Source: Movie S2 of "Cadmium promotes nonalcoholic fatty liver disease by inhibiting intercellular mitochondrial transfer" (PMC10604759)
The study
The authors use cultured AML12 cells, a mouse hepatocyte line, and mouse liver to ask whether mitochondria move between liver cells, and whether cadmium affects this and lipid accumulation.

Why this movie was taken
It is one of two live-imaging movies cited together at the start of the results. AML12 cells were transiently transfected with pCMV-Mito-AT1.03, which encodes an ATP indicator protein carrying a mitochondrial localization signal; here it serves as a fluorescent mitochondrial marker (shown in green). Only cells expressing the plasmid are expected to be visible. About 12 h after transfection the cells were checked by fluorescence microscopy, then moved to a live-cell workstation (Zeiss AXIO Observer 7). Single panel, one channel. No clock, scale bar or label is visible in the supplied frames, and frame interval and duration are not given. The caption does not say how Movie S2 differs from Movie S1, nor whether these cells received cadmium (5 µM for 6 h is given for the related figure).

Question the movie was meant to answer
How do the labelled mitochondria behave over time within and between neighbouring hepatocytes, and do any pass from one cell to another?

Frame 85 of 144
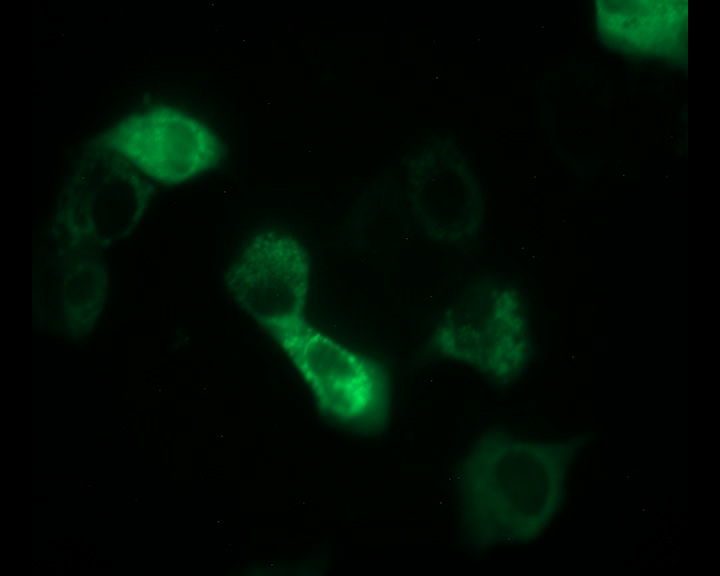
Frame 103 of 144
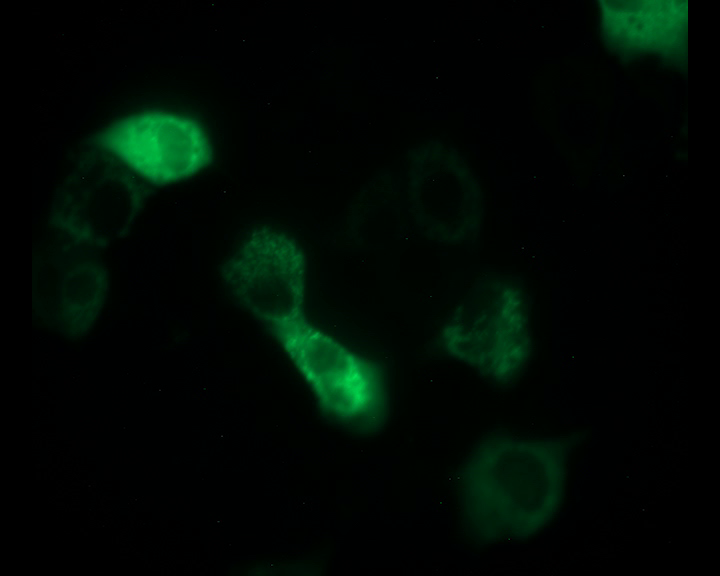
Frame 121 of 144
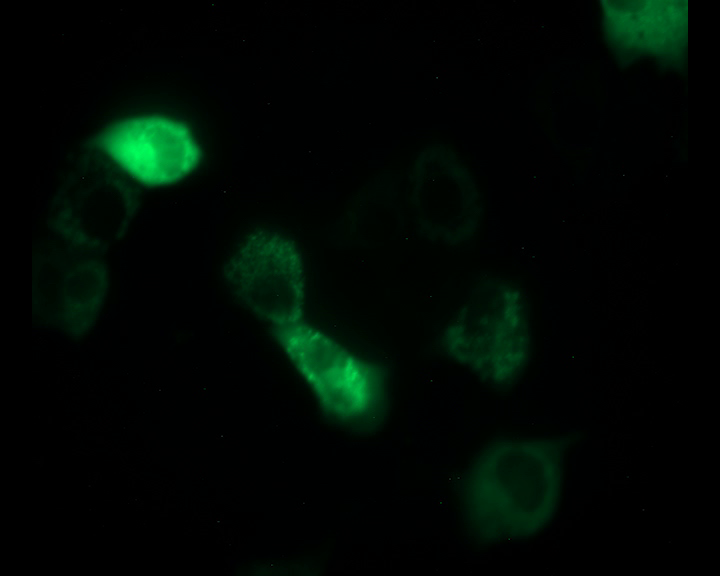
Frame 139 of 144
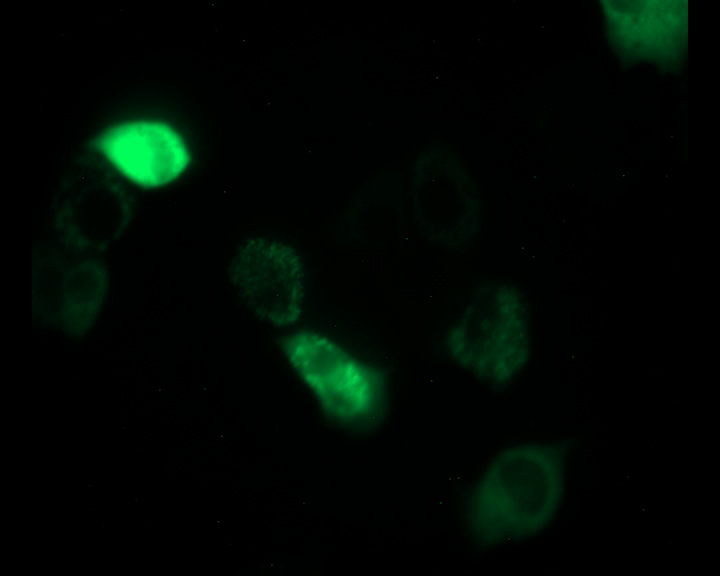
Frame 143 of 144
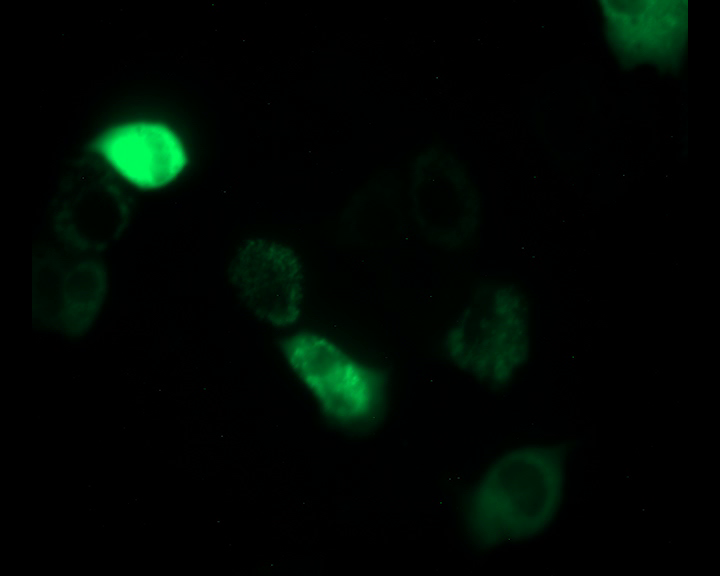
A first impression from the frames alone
One hepatocyte loses its diffuse marker in a step but keeps its mitochondrial grains, just as the pair parts. Seen: from about 129 to 135 the haze in the cytoplasm and over the nucleus drops, grains remain and look sharper, and a dark gap opens at the waist that persists to 143. The lower partner shows no matching drop. Inference: soluble sensor probably escaped through a damaged plasma membrane while sensor inside mitochondria stayed put. Cell death, a wound from a torn attachment, or a rapid change of cell height are all possible. Which comes first, leak or separation, is open and would set the mechanism: a tear wounds the cell, or a dying cell lets go.

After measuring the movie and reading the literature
Liver cell leaks loose marker, keeps mitochondrial marker
In the pair of liver cells the paper shows as evidence of mitochondrial transfer, one cell suddenly loses its loose fluorescent signal but keeps the grainy mitochondrial signal, most likely because its outer membrane became leaky, and the pair then visibly parts.

No dead-cell dye, second cytosolic colour or membrane marker was imaged, so membrane rupture is an inference. What follows separates it from what is seen.

The cells carry a sensor addressed to mitochondria, but part of the signal is diffuse, over cytoplasm and nucleus. One colour thus shows a loose pool and an enclosed pool.

In Movie S2 the upper cell of the central pair loses the loose pool abruptly. Each time point is stored twice, so the change spans about three. From frame 129 to 135 haze falls 27% and nuclear signal 31%. In a separate registered test, coarse signal falls 25% and grain contrast 2%, outside all 60 other intervals of that cell. Simulated blur and dimming give different patterns. The other seven regions do not step.

Movie S1 repeats it in 2 of 5 regions: coarse losses of 60% and 44%, with grain contrast within 9%. The total is 3 of 13 regions. The S1 cells step together, one frame after the movie's largest field jump, so a shared disturbance is possible.

A leak through the plasma membrane, with mitochondrial contents retained, explains all three best. Several measurements pull the other way. Grain patterns correlate only 0.61 across the S2 step, the cell shrinks, and one rim region falls late. Change of cell shape, or ATP-dependent dimming of the sensor, remains possible.

In the one pair that parts, the waist thins over many time points, most haze goes at 129-131, and the gap opens mostly at 131-133. The visible gap follows the leak, favouring a failing cell that lets go, but an unresolved tear could precede it. The other two leaks show no such parting, so tearing is not required. The lost light does not turn up in the partner: its nuclear region rises about 5%, but its overall coarse signal changes 0.0%.

The paper cites both movies as showing cross-cell transfer of mitochondria. Fig. 1A boxes this pair, and its last panel appears to show the cell after the step. The passages read, Fig. 2, graphical abstract and supplement text mention no leak. The dimming in that panel should not be read as marker passed to the neighbour. This does not test the paper's other transfer assays.

Leakage of fluorescent protein through a perforated membrane is known, as is protein release in necrosis. The biology is ordinary; its use is as a caution about this pair. The trigger, cadmium, transfection or light, is unknown.

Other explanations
1) Focus or stage shift, about 3%: simulated blur lowers grain contrast, not haze, opposite to what is seen. Against me: the S1 step follows that movie's largest field jump by one frame (5.7 px, 32-33), and two S1 cells step together, so a shared disturbance may have triggered them; 3 of 5 regions did not step. 2) Rapid cell-height or shape change, about 8%: shrinking area and changed grain pattern fit; large irreversible S1 loss and held grain contrast fit less well. 3) ATP-dependent dimming of the FRET sensor without protein loss, about 5%: filters not stated; it cannot be tested in one channel. 4) Marker moving to the partner, about 2%: lower nuclear region does rise about 5%, but the lower half as a whole declines and its coarse change is 0.0%. 5) A mechanical wound from parting is a sub-case of the leak, about 12%: parting seen in 1 of 3 leaks, after the haze step. 6) Bleaching: gradual, rejected.

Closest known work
Nearest opened: PMC6100089, GFP loss at the endpoint of cell death is mainly leakage of contents through the perforated membrane. Same principle; population assays in A549 cells, no mitochondrial pool. New here: 3 single-cell examples in AML12 with two pools of one marker, and the fact that one lies in a pair published as transfer. PMC10657445 (opened): NINJ1-dependent release of large proteins in regulated necrosis; same end event, other cells. PMC8720079 (opened): dextran efflux in secondary necrosis; other cargo. PMC8718804 (opened): blue light can cause immediate or delayed death; possible trigger only. PMC3407092 (abstract): digitonin opens the plasma membrane selectively; imposed by detergent. PMC4805700 (abstract): cadmium cell death in endothelial cells. None found in nine searches that reinterprets these movies; the search covers titles and abstracts only.

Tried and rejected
Focus change and uniform dimming (simulated); stage jump; transfer to partner; bleaching; true sharpening of grains. My earlier statement that the grains are the same objects is withdrawn (correlation 0.61 over the full step). Small rises at S2 frame 127 and S1 frame 33 are partly integer background rounding. Frame interval not recovered: Fig. 1A clock has no units. A further S1 cell in the bottom-left group breaks up at frames 11-14, but overlaps its neighbour and is not counted.

